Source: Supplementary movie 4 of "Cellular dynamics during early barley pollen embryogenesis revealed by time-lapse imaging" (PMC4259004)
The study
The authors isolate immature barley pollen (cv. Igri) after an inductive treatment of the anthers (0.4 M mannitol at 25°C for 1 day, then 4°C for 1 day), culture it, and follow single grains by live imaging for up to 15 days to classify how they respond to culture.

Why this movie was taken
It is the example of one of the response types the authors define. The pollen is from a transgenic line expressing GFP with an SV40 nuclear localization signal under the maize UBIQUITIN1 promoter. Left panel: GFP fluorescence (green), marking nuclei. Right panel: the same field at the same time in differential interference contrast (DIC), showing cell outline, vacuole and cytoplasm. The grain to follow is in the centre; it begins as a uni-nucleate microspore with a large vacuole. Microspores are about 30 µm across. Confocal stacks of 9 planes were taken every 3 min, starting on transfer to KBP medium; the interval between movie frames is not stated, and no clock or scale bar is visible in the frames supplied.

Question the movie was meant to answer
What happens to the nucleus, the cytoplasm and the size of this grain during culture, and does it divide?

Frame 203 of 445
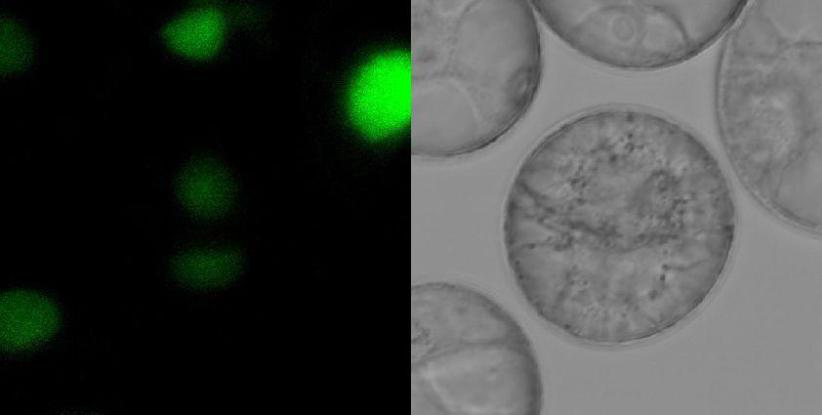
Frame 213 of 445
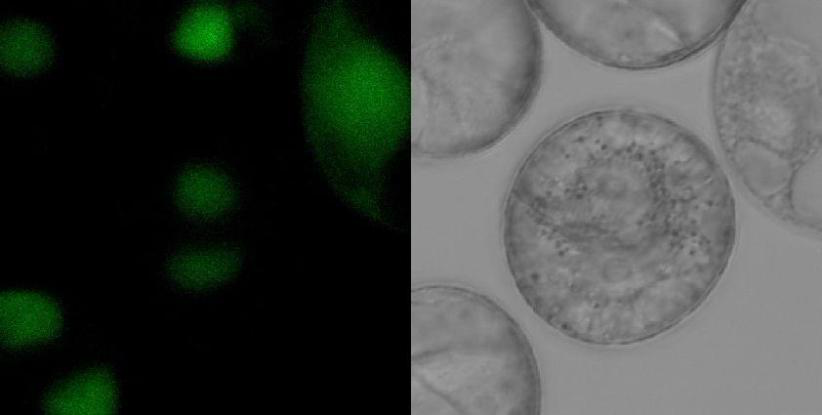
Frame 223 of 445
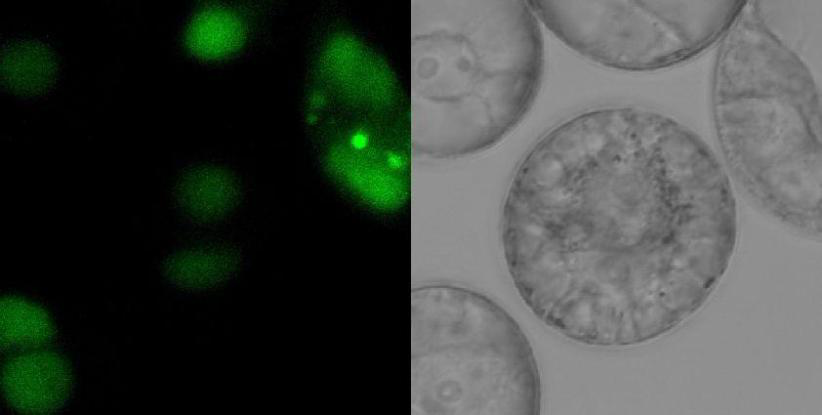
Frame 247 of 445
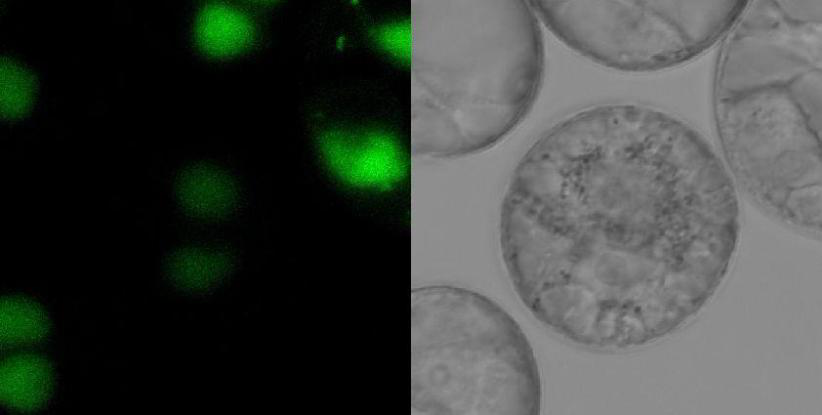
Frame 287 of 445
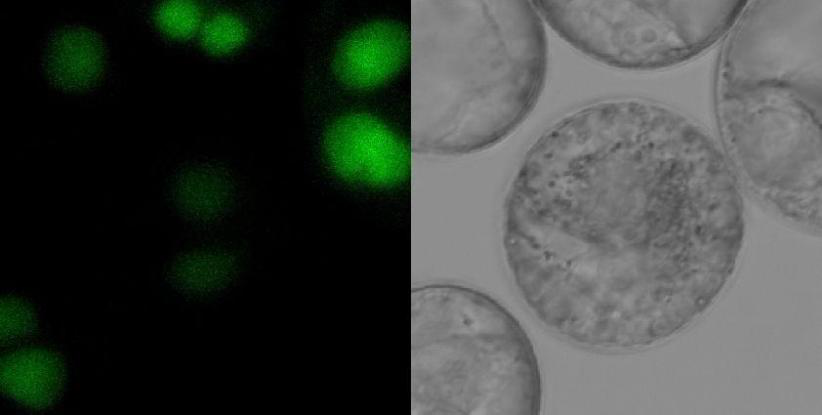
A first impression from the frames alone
The granule cluster forms where the germination pore projected at the start. Seen: at frames 1-13 the pore ring lies to the side of the grain centre and slightly above it. The dense granule cluster (clearest at 318-368, still present at 445) occupies nearly the same position relative to the grain centre. The notes found the wall stationary while the nuclei moved. Known: the pore marks the polarity axis of grass microspores, with the nucleus normally opposite it. Inference: the polarity may be inherited from the pollen axis rather than created anew. The pore can no longer be seen when the cluster forms, and the cluster's depth is unknown, so the match may be coincidence.

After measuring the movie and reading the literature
Granules gather on the pore side, depth unknown
In the one arrested barley pollen grain shown, dark starch-like granules gathered on the same side of the grain as its germination pore, but only loosely aligned with it, and the movie cannot show whether they lie at the pore's depth.

The decisive test, depth, could not be run: no z-stack was supplied. What follows concerns one type III grain in projection (1 of 1 seen; the paper scored three).

A barley microspore carries one germination pore, usually with its nucleus on the far side. This grain's nucleus divides once opposite the pore, the daughters move to the centre, division stops and granules the authors call starch accumulate. The first reader noticed that the granule cluster sits where the pore was.

The pore is a ring to the right of centre, slightly above it. Averaging frames keeps it visible in the GFP channel to frame 70 at 15-20°, and DIC shows it to about frame 110. The wall's relief then shows no in-plane rotation beyond 1° in focused windows to frame 436; the defocused windows in between match weakly. Tumbling was not measured.

The granular mass does lie on the pore side. After removing the pore's own blur, its centroid over frames 203-436 is at 15°, 1.8 µm from the pore in projection. But the match is loose. The darkest point of the gain lies 3-4 µm away and 22-32° off in every window. Darkness rises as much 30° to either side as at the pore. The pore site was already among the darkest before any granules formed. Before frame 246 even the centroid is about 26° off. Fine granules are only weakly asymmetric and peak mostly at the top or left. Some granules are visible while the equator is in focus, although the pore must lie about 13 µm above or below it.

Other movies do not settle it. In Video 3, with the pore side-on, nuclei and cytoplasm move to the pore and granules look densest there. Measured, however, that sector was already textured at frame 225, and texture then rose more on the far side. Video 1 is suggestive by eye only. Videos 5, 6 and 7 were not informative.

My reading is that granules gather in cytoplasm beside the upper nucleus, near where the partition appears to end, and that the pore overlaps this broad sector in projection. Inherited pollen polarity is possible but untested.

The paper labels the pore and shows the granules in one figure, and reports nuclei moving to the pore in other types, but does not connect granules with the pore. Six limited searches found no such report. Side-on type III grains with starch stain and full stacks would decide it.

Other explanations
1. Cytoplasm and plastids are drawn to the pore side by a polarity kept from the microspore (about 30%). For: no in-plane rotation; centroid match from frame 246; in Video 3 nuclei and cytoplasm move to the pore and dense granules are visible there; the authors report nuclei going to the pore in type II and bi-cellular grains. Against: one grain; loose early match; peak offset; gain not centred on the pore; in Video 3 the granule-texture gain is larger away from the pore; depth unknown.
2. Contact with the right-hand neighbour or the light path biases the cluster (about 10%). For: the neighbour touches at upper right. Against: contact is above the cluster by eye. Untested.
3. The pore's own out-of-focus shadow explains it (about 4%). For: 6-8 grey levels from the start. Against: darkness at the pore site rises to about 22 and granules are individually visible.
4. The grain rotated (about 1%). Against: rim relief within 1° in focused windows.

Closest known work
PMC4259004 (source, opened): the nearest. Same: pore position, starch accumulation in type III, nuclear movement to the pore in type II and bi-cellular grains. Differs: no statement or measurement of where granules lie relative to the pore. What is left as new is only the same-side, in-projection relation in one grain, with no in-plane rotation.
PMC7792217 (opened by passages): amyloplasts form from proplastids in cultured barley microspores; the passages read give counts and types, not position relative to the pore.
PMC11130342 (abstract only): the rice pore forms at the distal pole of the microspore; supports the pore as a polarity mark, nothing on starch.
Six searches found no report of starch placed at the pore in cultured cereal pollen. They cover open titles and abstracts only, so older ultrastructure work could hold it.

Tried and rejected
GFP ring search after frame 70: no reliable detection. Raw darkness peak before frame 221 fell on the dark left rim, so a baseline was subtracted. Ranking 12 discs by darkness: rejected as evidence because the pore disc already ranked first or second before granules formed. Fine-granule angular profile: weak asymmetry not centred on the pore. Focus test of depth: uninformative. First Video 3 profile used an ill-fitting outline and was discarded; the second was hand-seeded, may include pore relief, and showed a larger gain away from the pore. An ellipse fit that failed at frame 1 was replaced by a circle fit.

